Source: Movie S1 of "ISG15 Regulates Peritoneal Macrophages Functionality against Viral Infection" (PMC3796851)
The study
The authors compare primary cells from normal (ISG15+/+) mice and mice lacking ISG15 (ISG15−/−), including embryonic fibroblasts and resident peritoneal macrophages. They infect them with vaccinia virus and test whether ISG15, an interferon-induced protein, affects the response to infection.

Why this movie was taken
It films the ISG15+/+ macrophages after vaccinia infection; a companion movie films ISG15−/− macrophages. The related still images used the WR strain at 5 PFU/cell; the dose for the movie itself is not stated. Single grey transmitted-light panel, no fluorescent marker; the paper describes phase-contrast for the related stills. The caption says filming ran from 8 to 9 h post-infection, but the printed clock runs from 15:52:09 to 17:20:27 (about 88 min); 42 frames, so about 2.2 min apart if evenly spaced. Scale bar 75 µm.

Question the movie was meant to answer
Do the shape and appearance of normal macrophages change during this period after vaccinia infection, and if so, how and in which cells?

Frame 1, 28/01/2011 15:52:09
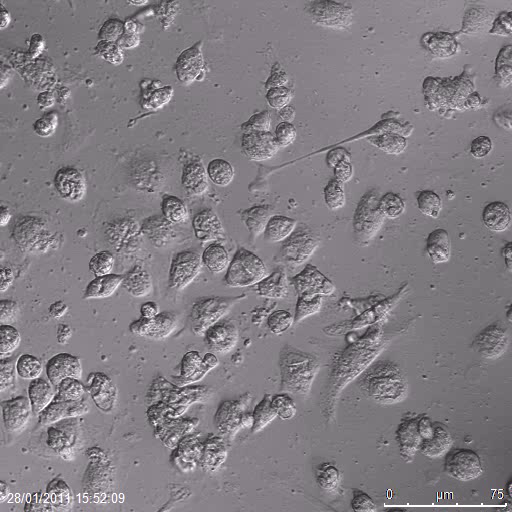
These are resident peritoneal macrophages, adherent phagocytes that normally flatten on their substrate, anchoring and crawling through actin-rich protrusions while they sample their surroundings and engulf particles. Vaccinia replicates entirely in the cytoplasm, and in other cell types it remodels actin and adhesion, causing contraction, blebbing, rounding and altered motility. ISG15, induced by interferon, can be attached to other proteins or act unattached. These cells have it, so the movie tests how ISG15-competent macrophages behave some eight hours into infection; attributing any behaviour to ISG15 needs the ISG15−/− companion.

The population is already mixed. Many cells are compact and rounded, roughly 15 µm across, consistent with weak spreading, while others remain flat and granular, and a few are strongly polarised. Two long spindle-shaped cells lie side by side, and another cell holds a thin process of about 90 µm ending in a broadened foot, so adhesion and cytoskeletal tension persist there. Elsewhere, cells are lumpy, carry rounded protrusions or cluster in an irregular, ruffled group, which could reflect blebbing, membrane ruffling or cell contact. Rounding may be a viral effect, but incomplete spreading, early death or small peritoneal lymphocytes could look similar. Without a marker or a pre-infection frame, neither infection of individual cells nor the onset of these shapes can be established.

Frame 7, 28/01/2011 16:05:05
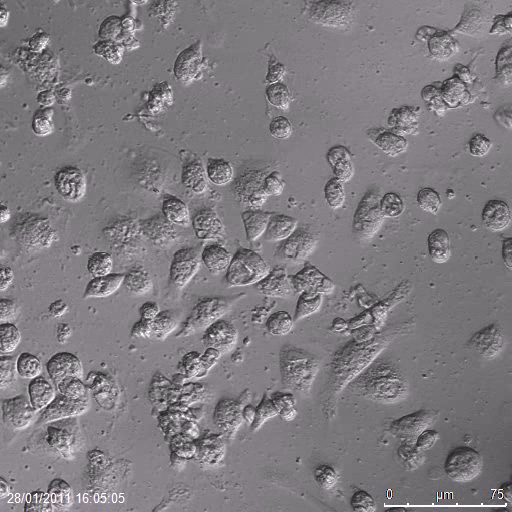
A subset of the macrophages is actively contracting and remodelling its surface, while most neighbours keep their shape and place. The cell with the 90 µm process loses it in about two minutes (between 15:56 and 15:58), leaving a short stub and then a lobed body. Such speed suggests the foot lost its grip and stored tension or actomyosin contraction pulled the process in, or that it broke. A lumpy, granular macrophage, apparently carrying a smaller smooth round cell, had crawled about 30 µm onto the foot just beforehand, so contact may have helped dislodge it. That crawling cell then goes the other way: strongly lobed at 15:58-16:00, it flattens by 16:05 into a broad granular sheet, so its blebs did not stop it re-adhering.

Blebbing, only suspected earlier, now has better support: an oval cell at the far right repeatedly bulges and smooths over, as when cortex detaches and re-forms, and the broad ruffled body at the upper right, perhaps several overlapping cells, becomes strongly lobed. The smaller spindle cell also turns knobbly, but its larger partner stays stretched and a cell in the lower-right cluster spreads a flat sheet. Contraction is therefore not uniform. Vaccinia-driven contractility or early death could explain it; reversible blebs argue against immediate death in that oval cell.

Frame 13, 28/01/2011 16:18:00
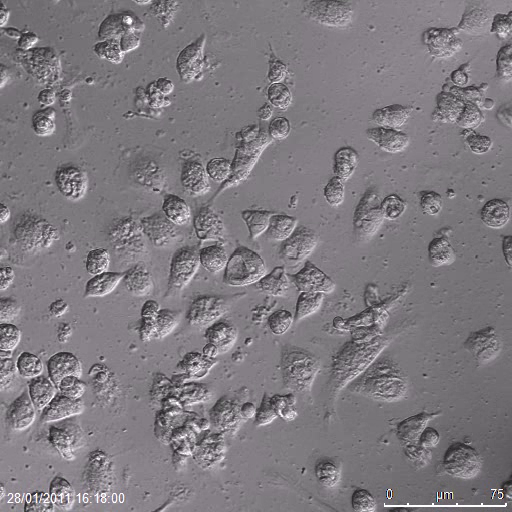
The first probable death of the film happens here, beside cells whose motility machinery still works. In the lower-left group a taut oval macrophage dulls by 16:07 and by 16:09 is only a pale, ragged patch of granules; from about 16:13 its residue hardly changes. Loss of the domed, refractile body in two to four minutes fits membrane rupture and escape of cytosol, though nothing here reports permeability.

The crawling macrophage that had reached the lost process's foot behaves quite differently. From its flat sheet it touches the round cell on one side by 16:07, extends toward another round cell on the opposite side and meets that one around 16:13; by 16:18 it is a polarised body with a tapering tail, about 55 µm long. This probably reflects actin-driven protrusion at the front with slower release at the rear. The knobbly cell that had lost its long process also smooths and spreads over about ten minutes, so a lumpy surface is not necessarily terminal.

The far-right oval cell still blebs, its rounded protrusion shifting position. At the upper left a flat granular cell draws in its margin and gains a taut, rounded outline. Many neighbours, including the long spindle cell, barely change. Viral effects remain plausible, but ordinary motility could explain the polarising cell.

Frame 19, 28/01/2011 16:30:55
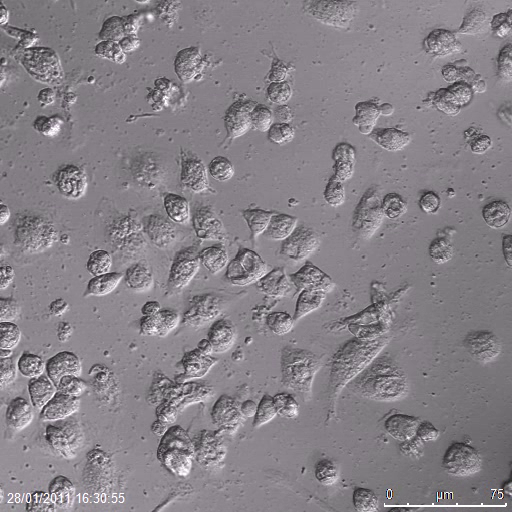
One macrophage completes a crawl while another stops moving altogether. The polarised cell thins and withdraws its tail, becomes lobed at 16:20-16:22, and by about 16:26 is a compact body roughly 20 µm across. It leaves the round cell at its rear behind and ends up beside the one it had reached at 16:13, so the retraction moved it forward, as rear release and actomyosin contraction would. A short new process by 16:30, pointing back the way it came, shows its cortex still works.

The far-right cell that had blebbed since the start does the opposite. After 16:20 it no longer bulges or shifts: its granules and small attached blebs hold the same pattern, with frame-to-frame change about a sixth of its earlier level, less than in the quiet central cells. That suggests it died without bursting. In pyroptotic macrophages, movement stops at permeabilisation and lysis can come separately (PMC5682879); which pathway acts here is unknown.

Elsewhere two tapered cells round up, the upper-left cell stays rounded and taut, and the upper member of a pair, the cell that lost the long process, throws out changing lobes while its partner stays oval. A large rounded body emerges from the ruffled cluster. The long spindle and angular central cells stay attached, so the response remains heterogeneous.

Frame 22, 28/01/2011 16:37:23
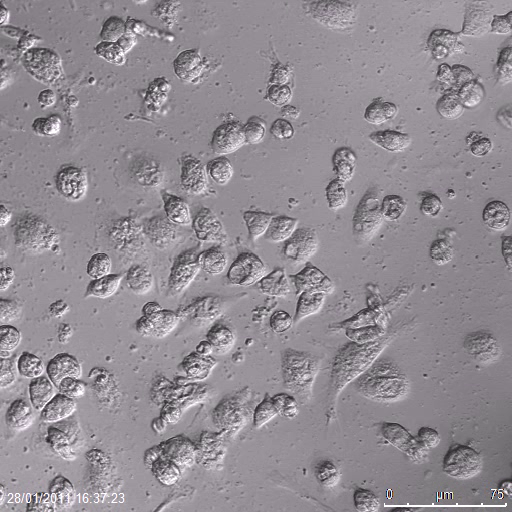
Contraction no longer dominates: several macrophages withdraw blebs, crawl or spread while others still round up, so the cortex and adhesions are being remodelled reversibly. The lobed upper member of the blebbing pair smooths by 16:33 and becomes a compact two-lobed body apart from its partner, which tapers at its ends. Probably actomyosin cortex rebuilt under the blebs, which argues against terminal collapse there.

The cell that had grown a new process keeps it until 16:35, then shifts about 10 µm in that direction and absorbs it by 16:37, a smooth round neighbour moving with it. The process therefore probably served as a leading or anchoring extension, and the cell has reversed its direction of travel.

Near the top edge a flat cell widens into a sheet, and a rounded lower-right cell elongates. Conversely, a beaded cell compacts, and the large body beside the ruffled cluster becomes multilobed, as one deforming cell or several overlapping ones would. The far-right cell that stopped blebbing stays motionless, and the long spindle cell persists. In HeLa cells, vaccinia-driven contraction peaks before 4 h and cells then respread (PMC5425256), so blebbing this late need not be that early viral response; ordinary motility or cell stress remain possible.

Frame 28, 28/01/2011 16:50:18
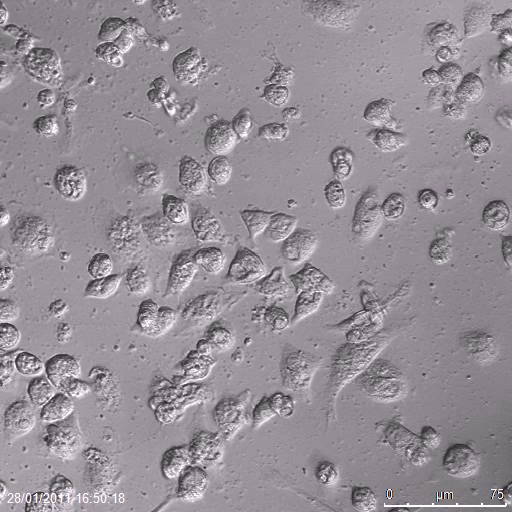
Two macrophages probably die in this interval while others spread, so collapse and recovery run side by side. In the upper-right cluster one of two large, smooth round cells turns dull and granular between 16:37 and 16:39 and does not regain its taut surface; its partner stays smooth. In the lower-left group a folded, rounded cell loses its relief between 16:44 and 16:48, becoming a pale granular body in which one round inclusion about 6 µm wide stands out, with a faint edge beyond it. This could be mistaken for spreading, but the loss of dense contents and the single sharp round body fit a leaking cell with its nucleus exposed; in pyroptotic macrophages the nucleus rounds and condenses as the membrane fails (PMC6294780). A vacuole is the alternative.

Protrusion still works elsewhere. The elongated lower-right cell widens and ruffles at its edge, probably by actin-driven lamellar extension. The upper member of the blebbing pair becomes broader with a short tail that reaches back to its partner.

The multilobed body beside the ruffled cluster resolves by about 16:48 into distinct, smooth rounded cells next to a flatter one, so at least some of its lobes were overlapping cells. The beaded cell separates into rounded and flattened parts, suggesting fragmentation. The long spindle and angular central cells barely change.

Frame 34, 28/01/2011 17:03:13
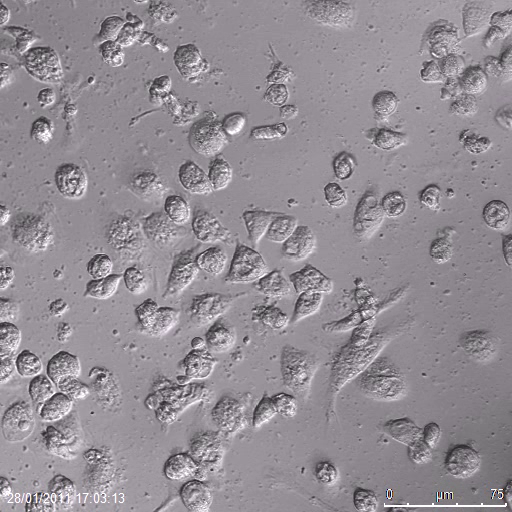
The dying lower-left macrophage now shows the clearest sign of lytic swelling so far: by 16:54 a smooth, thin, almost empty membrane bulges out beyond its granules and round inclusion, and then nothing in it moves. Water entering through a leaky membrane while organelles stay behind would produce this balloon; a spreading lamella would keep ruffling.

Elsewhere macrophages keep switching between contracted and extended states, with no population-wide collapse. The upper member of the blebbing pair rounds up by 16:56 to about 15 µm, holding only a thin link to its flatter partner. Just below that pair, another two-lobed body stays elongated against a neighbour until 17:01, then by 17:03 is a smaller, compact oval separated from it, probably through rapid contraction and loss of contact, unless it is two overlapping cells. The lower-right cell draws in its ruffled sheet, so that spreading was transient.

Other cells extend: near the large granular round cell, an oval cell gradually becomes a blunt rod about 22 µm long, while the smooth cell between them briefly carries a small protrusion around 16:56, as a transient bleb would. A round neighbour below tapers and meets the adjacent cell. The spindle and angular central cells keep their anchorage, and which cells are infected remains unknown.

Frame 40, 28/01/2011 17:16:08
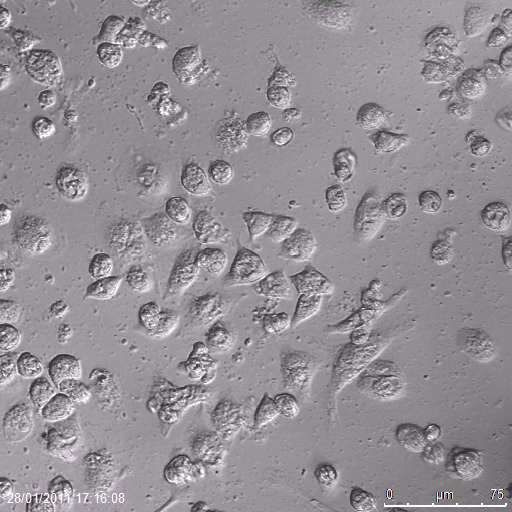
The most mobile macrophage in the field now dies, probably by lysis. The large granular round cell is the one that crawled onto the lost process's foot, flattened, polarised and then rounded up; within about two minutes, between 17:03 and 17:05, it loses its smooth, taut outline, and by 17:09 it is a coarse granular remnant with a ragged edge that does not recover. Such speed fits plasma-membrane rupture with loss of swollen cytoplasm, as suspected in the earlier collapses, though abrupt collapse of a large bleb could look similar; a membrane-integrity dye would be needed to tell. Active crawling had not protected it, and about 40 minutes passed between its rounding and its collapse.

Around it, contraction dominates. The rod-shaped neighbour bends, shortens and becomes a small oval about 13 µm long by 17:13, so its elongation was temporary. One of the two touching cells below rounds up and separates by 17:07, and the elongated lower-right cell compacts late in the interval. Cortical tension probably overcomes weakened adhesion there.

The spindle and angular central cells stay anchored, and the interiors of the angular cells still shift slightly, so neither rounding nor death is population-wide. Virus-induced death is plausible, but this cell's infection remains unproven.

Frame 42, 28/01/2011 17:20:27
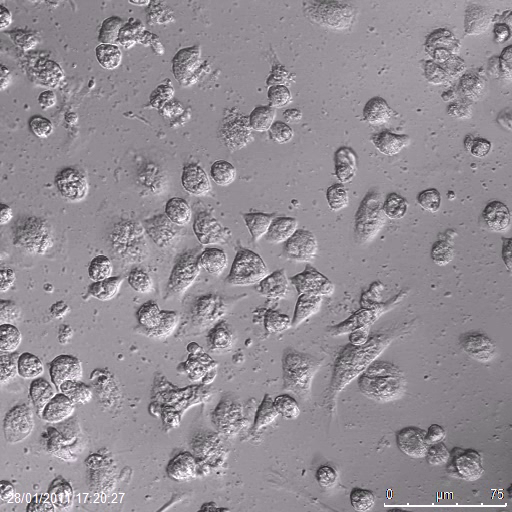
Two more large rounded macrophages lose their taut surface, so probable lysis recurs up to the end of the film. The large granular cell at the upper left was flat at the start, rounded up by about 16:20 and kept a smooth outline until 17:16; it coarsens at one edge by 17:18 and is a lumpy, ragged mass at 17:20. The last large smooth cell of the upper-right cluster turns dull and granular between 17:16 and 17:18, as its former partner had done earlier. Membrane rupture would fit, but bleb collapse remains possible, and neither cell can be followed long enough to exclude recovery.

Live behaviour continues beside the earlier remnant. The small oval cell there broadens and meets the smooth round cell, which shifts until it also touches the cell above, perhaps through renewed protrusion and adhesion. The lower-right cell completes its rounding, and the large round cell by the scale bar pulls its granular body away from a thin veil of membrane.

The spindle and most angular central cells remain anchored. Over the whole movie, then, a subset contracts, blebs and sometimes dies, with much reversible remodelling. In the study's bead-feeding film of uninfected ISG15+/+ macrophages at least one cell also collapses into a clear balloon, so such a death is not by itself evidence of virus.

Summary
Adherent macrophages balance actin-driven protrusion and substrate adhesion against actomyosin tension. Here that balance moves both ways, and single cells drop out of it by dying at intervals throughout the film. At 15:52 rounded, flat and stretched cells already coexisted. One cell lost its 90 µm process between 15:56 and 15:58, probably through adhesion failure and recoil, then blebbed, smoothed and spread again. Another crawled, flattened by 16:05, polarised by 16:18 and contracted to a compact body by about 16:26.

Probable deaths begin early. A lower-left cell became a granular ghost between 16:05 and 16:09; a far-right blebbing cell stopped moving by 16:20 and held the same shape for the remaining hour; an upper-right round cell collapsed between 16:37 and 16:39; another lower-left cell paled from 16:44 and ballooned by 16:54. The formerly polarised cell, followed throughout, collapsed between 17:03 and 17:05, and two more did so between 17:16 and 17:20. The spindle and angular central cells stayed anchored, and the interiors of the angular cells kept shifting, so they look alive. The movie shows contraction, recovery and repeated single-cell death, without population-wide collapse.

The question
Yes, some ISG15+/+ macrophages change shape and appearance: they retract processes, round up, bleb, re-extend, and at least seven probably die. Comparing 15:52 with 16:09, 16:22, 16:39 and 16:54 shows the early deaths; 17:03, 17:05 and 17:20 show the late ones. Most central cells change little. The movie answers the descriptive question clearly for individual cells, but the overall question only partly. Many cells were rounded at the start, infection of individual cells is unmarked, and no matched uninfected film exists. Macrophages do die after infection with vaccinia WR (PMC8551665), but in the study's uninfected bead-feeding film at least one ISG15+/+ macrophage also collapsed into a clear balloon. The ISG15−/− film starts denser and more clumped, so it is not a matched comparison either. Whether virus causes these changes, or ISG15 influences them, cannot be judged from these films alone.

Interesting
1. The deaths take two forms: abrupt loss of the taut outline, with one clear membrane balloon, and a cell that simply stops moving with its blebs preserved. In pyroptotic macrophages, loss of movement and lysis are separable (PMC5682879), so these could be stages of one pathway, or lytic and apoptotic death. Confidence is moderate for death and low for the pathway. Propidium iodide with annexin V imaging, LDH release, and loss of gasdermin D or MLKL would test it.

2. The smaller cell or cells against the large spindle cell keep changing shape from 15:52 to 17:20, while the spindle barely moves. Contractility may therefore be set cell by cell, through infection stage, adhesion strength or cell type. The contrast is clear; its cause is a guess. A fluorescent early/late vaccinia reporter with macrophage and fibroblast markers would test it.

3. Two cells were flat, rounded up, and collapsed roughly 40 to 60 minutes later, so rounding may precede death; yet the cell that lost its process recovered from blebbing and survived the film. A general sequence is uncertain. Long-term tracking with a membrane-integrity dye, with and without ROCK or myosin inhibition, would show whether contraction predicts or promotes rupture.

